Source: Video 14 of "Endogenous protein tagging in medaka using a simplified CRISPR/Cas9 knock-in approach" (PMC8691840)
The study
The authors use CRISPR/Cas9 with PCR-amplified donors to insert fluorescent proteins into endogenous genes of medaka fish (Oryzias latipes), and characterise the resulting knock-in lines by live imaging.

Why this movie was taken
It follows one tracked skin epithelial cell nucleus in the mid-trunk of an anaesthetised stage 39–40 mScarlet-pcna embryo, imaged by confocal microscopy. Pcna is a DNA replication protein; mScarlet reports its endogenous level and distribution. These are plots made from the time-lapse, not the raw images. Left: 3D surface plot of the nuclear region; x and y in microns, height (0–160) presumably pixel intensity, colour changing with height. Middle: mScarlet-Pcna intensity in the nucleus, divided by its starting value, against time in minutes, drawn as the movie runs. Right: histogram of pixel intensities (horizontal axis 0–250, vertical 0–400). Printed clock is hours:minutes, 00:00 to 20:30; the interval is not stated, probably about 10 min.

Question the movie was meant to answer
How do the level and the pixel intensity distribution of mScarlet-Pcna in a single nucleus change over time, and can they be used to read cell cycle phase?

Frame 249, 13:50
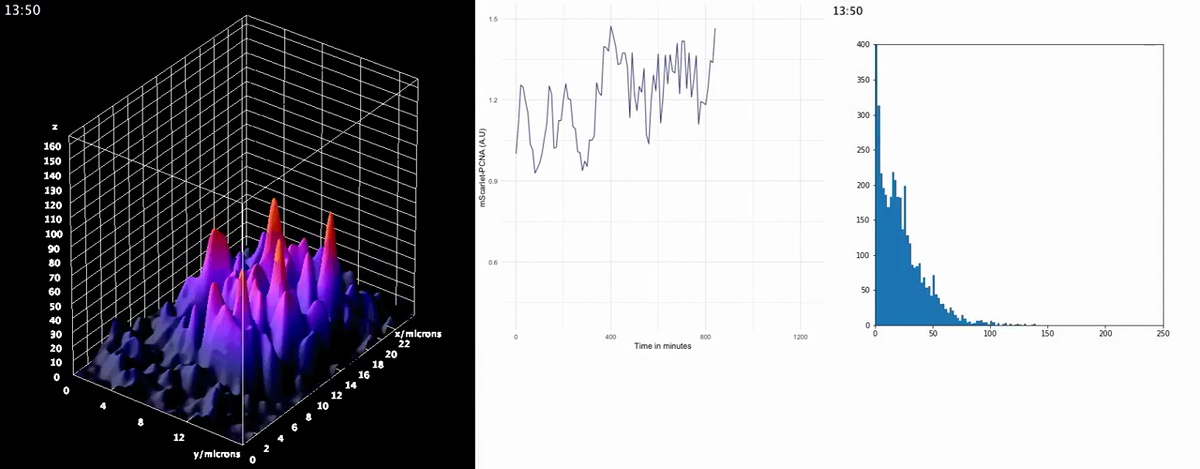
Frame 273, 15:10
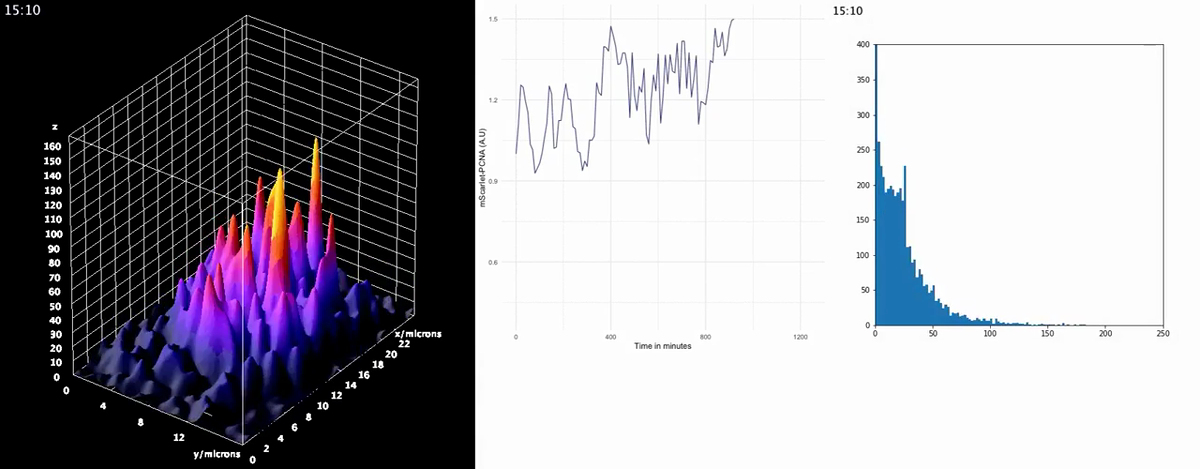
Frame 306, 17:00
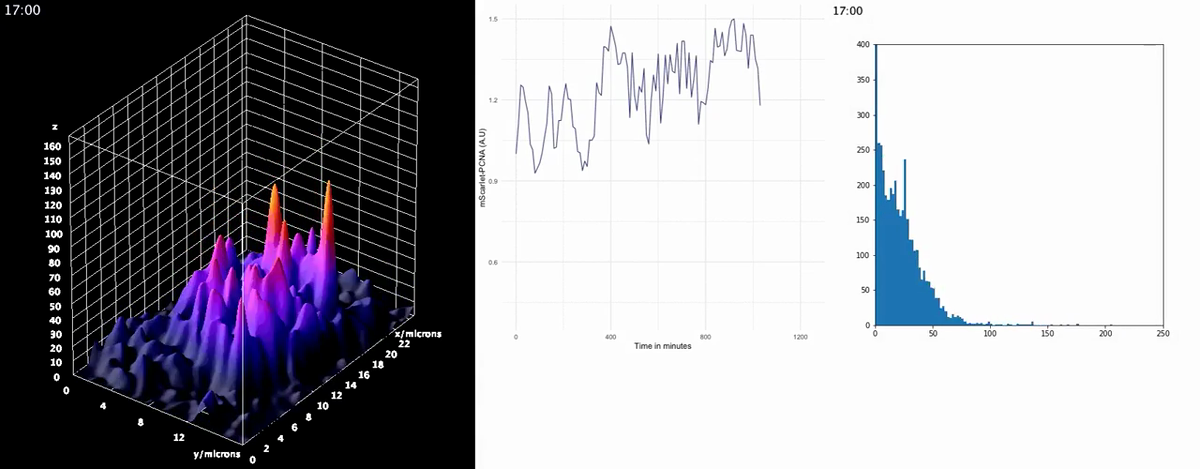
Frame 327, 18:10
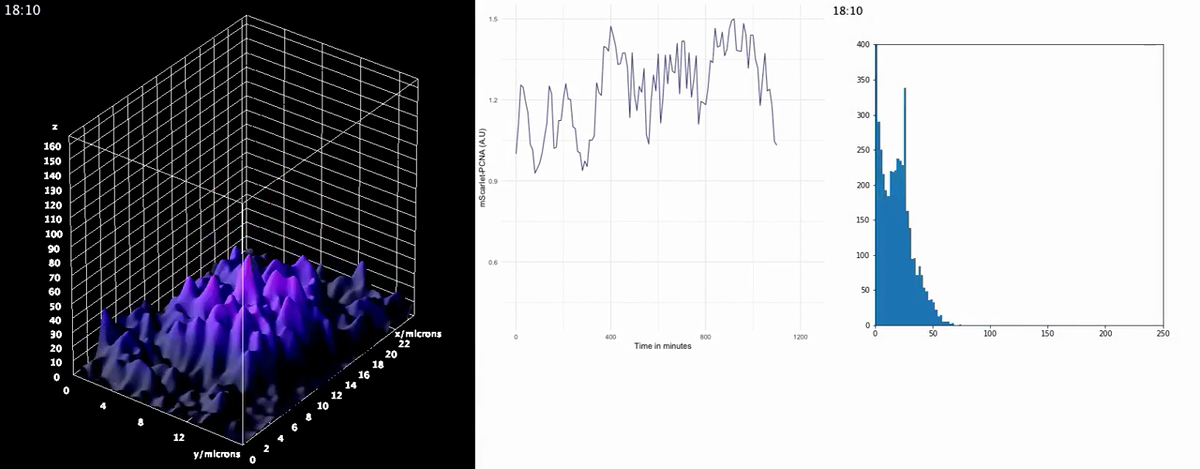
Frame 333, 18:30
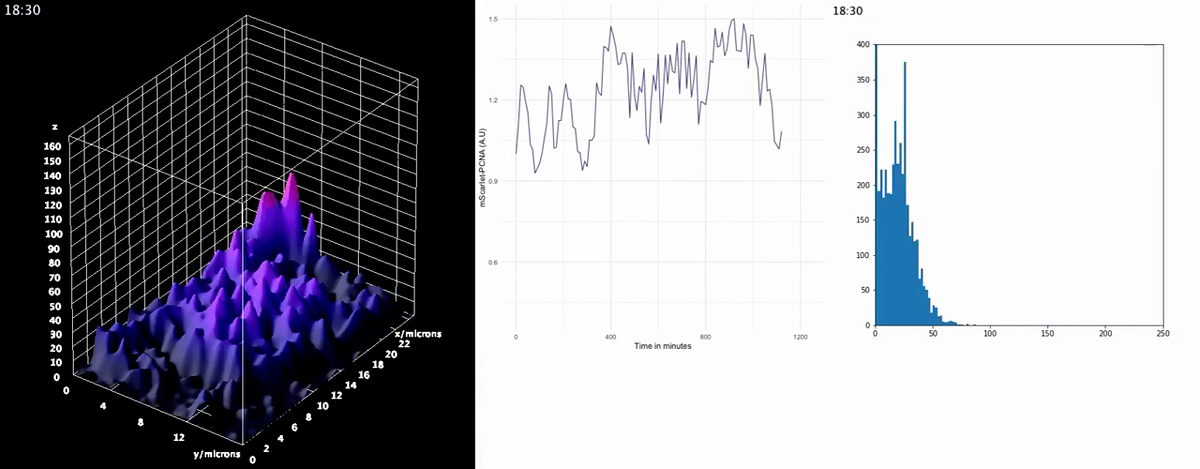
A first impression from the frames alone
A pair of far-side Pcna foci keeps nearly constant spacing for about three hours, and the inner one fades before the outer. Frames: one far-side peak stands at 13:50. Two neighbouring peaks are visible from 14:00 and stay at nearly the same places and spacing at 14:30, 15:10, 15:40, 16:20 and 16:50. The inner peak is taller in most of these views. By 17:00 the inner one is gone or small, while the outer still stands tall. The notes record persistence, but not the fixed pairing or the order of loss. Established: Pcna foci mark clustered forks, and large long-lived foci are typical of heterochromatin copied in mid-to-late S. Inference: the pair may be two heterochromatin blocks, or two parts of one compartment such as a nucleolar rim, held on a common scaffold and finishing at different times. Three hours is long for one group of forks, so new forks may be firing in turn within each domain.

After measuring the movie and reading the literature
Two fixed DNA-copying spots that switch off separately
In the one fish skin cell nucleus filmed, two bright spots of DNA copying stay about 4.4 µm apart for two to three hours and fade 20–30 minutes apart, but other spots there keep their spacing just as well, so this looks like ordinary late DNA replication.

The tests that would settle the mechanism (z-stacks, a heterochromatin marker, fork-turnover assays) cannot be run on these files, and everything below is one pair in one nucleus.

During late S phase Pcna gathers into bright spots where DNA is being copied. The first reader saw two neighbouring far-side spots that seemed to hold a constant spacing for three hours, the inner one then fading first.

The spots are real. Video 14 is a plot, but Video 12 shows the same nucleus in 2D, with spot R at the 3-o'clock rim and spot L at 4–5 o'clock. R is present in 15 of 18 time points and L in 17 of 18; none of 300 rotated controls reached this. R is weak before 15:00, and its score is not beyond the 95th percentile of random fixed positions, so two hours are secure and three likely. Spacing is 4.36 ± 0.43 µm. R goes at 16:50–17:00 and L at 17:20 in six of six settings. That R is usually taller is not supported.

The pairing is not special: R–L ranks 53rd of 91 pairs for steadiness, which meets the first reader's own condition for refutation. Many foci hold their places. I cannot say that late S is more stable than other phases, because the correlation decays no more in G2 (ratio 0.84) than in late S (0.77), so brighter foci may explain the higher late-S values.

Twelve separated foci fade at different times, with outer foci earlier (rho −0.58 to −0.73). R is further out than L, so its earlier loss may be part of that trend. The diffuse signal around R does not drop, which argues against simple defocus, but changing focus or nuclear shape remains possible.

The simplest reading, inferred, is that each focus sits on slowly moving chromatin and goes out when its region is finished. Heterochromatin, nucleolar rim, scaffold and fork renewal are untested here.

The source paper shows these foci (Fig. 4A', B') and others as stills (Figs 2B, 3A'), but follows no single focus in what I read. The nearest known paper, PMC3447815, reports in HeLa that foci do not move significantly and resolve in place, in a late S of about four hours. PMC4829660 gives replicon lifetimes of 33–57 min and successive firing. What remains new is a measurement in one medaka nucleus, plus a side point: most foci outlast the paper's 15:40 S/G2 mark.

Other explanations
1. A specially coupled pair on one scaffold or nucleolar rim (about 4%). For: steadier than 23 of 24 usable rotated trials. Against: rank 53 of 91 real pairs; no marker.
2. Different foci relighting at the same sites (about 15% for R before 15:00; under 5% later). For: R is dim and jumps early. Against: continuous bright signal from 15:00.
3. Order of loss set by focus change or nuclear shape rather than replication finishing (about 25%, order only). For: outer foci fade first and R lies further out than L; gap of 2–3 time points. Against: the diffuse level around R does not fall (27, 29, 27, 26, 31 at 16:40–17:20), nor does that around L (36, 39, 33, 37, 34). A z-stack is needed.
4. A real outside-to-inside order of completion (about 20%, overlaps with the best explanation). For: same radius trend. Against: one nucleus, borderline p, and HeLa cells replicate the periphery last.
5. Plotting or compression artefact (about 1%). Against: present in both renderings.

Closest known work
PMC3447815 (opened), nearest. Same: live endogenous PCNA, no significant movement of individual foci, foci resolving in place at different times, late S of 244 ± 17 min. G2 scored from loss of the last focus. Different: HeLa, 15 cells, chromobody, 4D tracking; periphery replicates in late S.
PMC4829660 (passages opened): replicon lifetimes of ~57 min (human) and ~33 min (mouse), late-S clustering, domino-like firing of neighbours. Different: cultured mammalian cells.
PMC10617993 (passages opened): chromatin motion reduced in S phase and near replication sites. Different: human cells, sub-second tracking.
PMC8691840, source (passages and figures opened): same cell, pixel statistics only.
Left as new: only the measurement in one living medaka nucleus, with its possible outer-first fading.

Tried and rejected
Special pairing: rejected, rank 53 of 91. Inner peak usually taller: not supported. Late S more stable than other phases: dropped, because the 80/10-min correlation ratio is higher in G2 (0.84) than in late S (0.77). Fade times scattered independently of place: dropped, because they correlate with radius. My first-draft statement that no other late-S nucleus exists as an image was wrong: Figs 2B and 3A' show some, as stills. Simple focus loss at R: not supported by diffuse signal. Rotated null for spacing is small (24 of 300 trials usable). Overlay circle: blue channel used and circle masked. Video 11 viewed only.

